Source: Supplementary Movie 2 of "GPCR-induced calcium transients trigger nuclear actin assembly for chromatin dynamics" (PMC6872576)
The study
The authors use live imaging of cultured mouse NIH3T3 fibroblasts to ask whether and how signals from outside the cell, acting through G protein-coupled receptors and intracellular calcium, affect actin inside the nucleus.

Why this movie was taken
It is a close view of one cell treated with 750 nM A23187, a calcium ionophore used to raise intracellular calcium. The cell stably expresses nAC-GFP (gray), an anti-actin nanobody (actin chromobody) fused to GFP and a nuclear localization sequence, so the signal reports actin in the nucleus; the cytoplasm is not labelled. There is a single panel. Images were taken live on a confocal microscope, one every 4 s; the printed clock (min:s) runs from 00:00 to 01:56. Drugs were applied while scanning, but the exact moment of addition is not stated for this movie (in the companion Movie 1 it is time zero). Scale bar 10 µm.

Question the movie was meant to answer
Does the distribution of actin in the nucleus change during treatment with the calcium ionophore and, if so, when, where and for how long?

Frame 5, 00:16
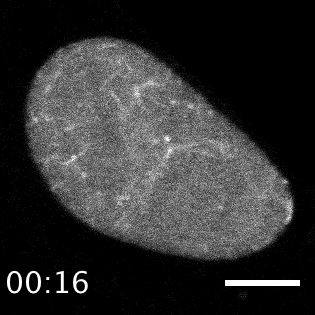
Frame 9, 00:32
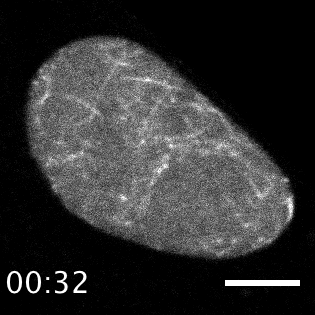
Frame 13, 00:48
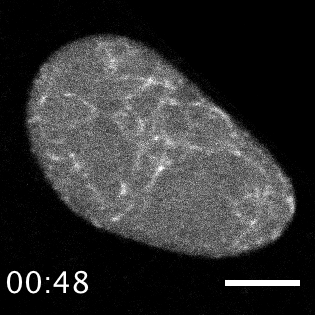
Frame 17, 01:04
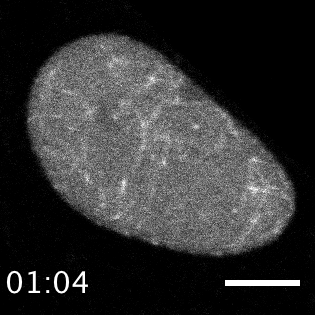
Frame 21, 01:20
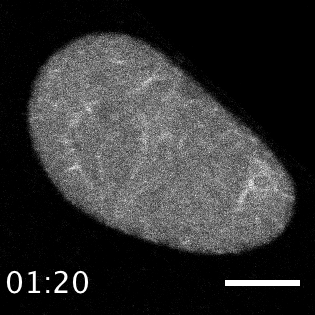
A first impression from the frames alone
One stationary focus persists for about a minute, then becomes a rod that swings and elongates. Seen in the close-ups: a focus appears at 00:12 and stays at almost the same place through the rise, plateau and early decline. It elongates into a rod around 00:40 to 00:44, swings from leaning one way to leaning the other by about 00:52 to 00:56, stretches into a thinner strand at 01:08, and fades at 01:12. The notes describe only the rod stage and later withdrew its stability, but its full visible history is about 60 s, longer than that of most strands. Inference: it could be an anchored nucleation or bundling centre whose filament pivots about a fixed point. The swing could reflect pull from neighbouring strands, chromatin motion or motor activity. It ends up in line with the mid-nucleus strand, so the two may have joined.

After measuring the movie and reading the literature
Nuclear actin spot becomes a tilting rod
After a calcium rise, one actin spot in one cell nucleus stays put for about half a minute and is followed at nearly the same place by a short rod whose tilt changes by about 50 degrees, but one slice every 4 s cannot tell a turning rod from one filament replacing another.

The decisive test comes first: whether this is one turning rod, two filaments in relay, or one filament tipping through the slice cannot be settled from one plane every 4 s. The available comparison came out even, so the anchored-pivot reading is not supported.

Raising calcium fills this fibroblast nucleus for about a minute with a fine actin network. The first reader picked one spot near the curved edge that seemed to sit still, turn into a rod, swing, stretch and vanish. This is one locus in one nucleus.

After drift correction, nothing is detected in frames 1-3 and a signal follows from 00:12 to 01:12; its first two frames and its last are no stronger than a stray detection elsewhere, so 00:20 to 01:08 is secure. From 00:16 to 00:36 the focus holds position to about 0.2 um. From 00:40 to 00:56 a short rod changes angle from about 115 to 63 degrees, beyond fitting error, then partly turns back. By 01:08 it is longer and dimmer.

Two measurements go against the pivot. The brightest part shifts 1.6 um between 00:44 and 00:52. During the swing the steadier end is the far one; the end at the old focus moves. And the middle frame is fitted as well by a fading plus an appearing rod as by one turning rod. Intermediate angles in one direction favour a single rod, but do not decide it.

The spot is not exceptional. Nine linked tracks in this nucleus last 40 s or more, against about two expected after shuffling; one outlasts this spot. Five of the other eight also span 80 degrees or more of orientation, though noisily. Thirteen of 176 tracks in the thrombin movie last as long, without a null run there; one interior dot lasts about 20 s in the faster ionophore movie. Only three other loci were viewed as strips for a swing; none was clear. The INF2-knockout movie showed no network by eye in six frames.

The paper shows this cell in Fig. 1a and reports the network and its envelope origin, but follows no individual focus. Figs 2, 4 and 5 were not opened. The nearest later paper opened describes the same network reorganising through the nucleus. Seen: focus, rod, angle change. Inferred: passive motion would suffice. Untested: identity, anchor, motor, joining. Ordinary network remodelling is most likely.

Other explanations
(1) Two or more filaments relaying through one spot (~30% overall, included in the ordinary class). For: brightest part moves while the focus fades; two-rod fit ties. Against: one-way angle series, frames 11-15. (2) Filament tilting through the slice, dot to rod (~15%). For: dot-to-rod change; longer and dimmer late; imaging was x,y,t. Against: no direct evidence; length not monotonic. (3) Anchored nucleation/bundling centre with filament pivoting about it (~8%). For: focus held ~20-30 s before the rod. Against: the steadier end is 1.6 um from the focus; no nucleator marker. (4) Motor- or tension-driven swing (~5%): no evidence for; untested. (5) Joining to the mid-nucleus strand: roughly in line by eye at frames 18-19, continuity not measured; not established. (6) Drift, noise, duplicated frames as cause of the whole sequence: rejected (~2%). (7) Envelope invagination with INF2 as interior anchor: Fig. 3a shows interior INF2/lamin peaks and Movie 7 interior lamin spots, but red-green correlation inside is near zero (-0.10 to 0.11); not testable at this locus.

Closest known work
Nearest, opened: PMC6872576 (source): same cell and same transient network of about the same life; does not follow individual structures. PMC11549082 (opened by keyword): calcium-triggered, highly transient F-actin 'reorganizing throughout the nucleus', gone in 2-4 min, SUN2/INF2 dependent; same event class, no focus-to-rod swing in the passages read. PMC4577826 (opened by keyword): DNA-damage long filaments, nucleolus-associated filaments and clusters, possibly time points of one structure; different trigger and time scale. PMC10684888 (opened by keyword): filaments contacting replication sites; no pivoting in passages read. PMC10885181 (review, opened by keyword): puncta and filaments depend on probe. PMC11325199 (search opening only): replication centres on long filaments more mobile. Left as new: only the description of one focus-to-rod sequence in one nucleus.

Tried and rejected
Drift as the cause (corrected; angle change remains). Noise as the cause (SE ~1-6 deg vs 52 deg). Frame-13 width as a test of crossing filaments: synthetic mixtures give the same width, dropped. BIC with fixed templates favoured one rod but was unequal in parameters and pixels are correlated (lag-1 ~0.65); equal-parameter models tie. Uniqueness of persistence: rejected. Longest-track length as evidence: weak, null 95th percentile of the maximum is 72 s against 76 s observed. Focus as pivot: not supported. Interior lamin as a general anchor: no correlation. Movie 7 dot trace contaminated by arrowheads in frames 27-35, weak at frames 43-51 and 75, and moves up to ~5 px, so only a rough duration is used. Frame-11 bootstrap ends swap labels, not used.

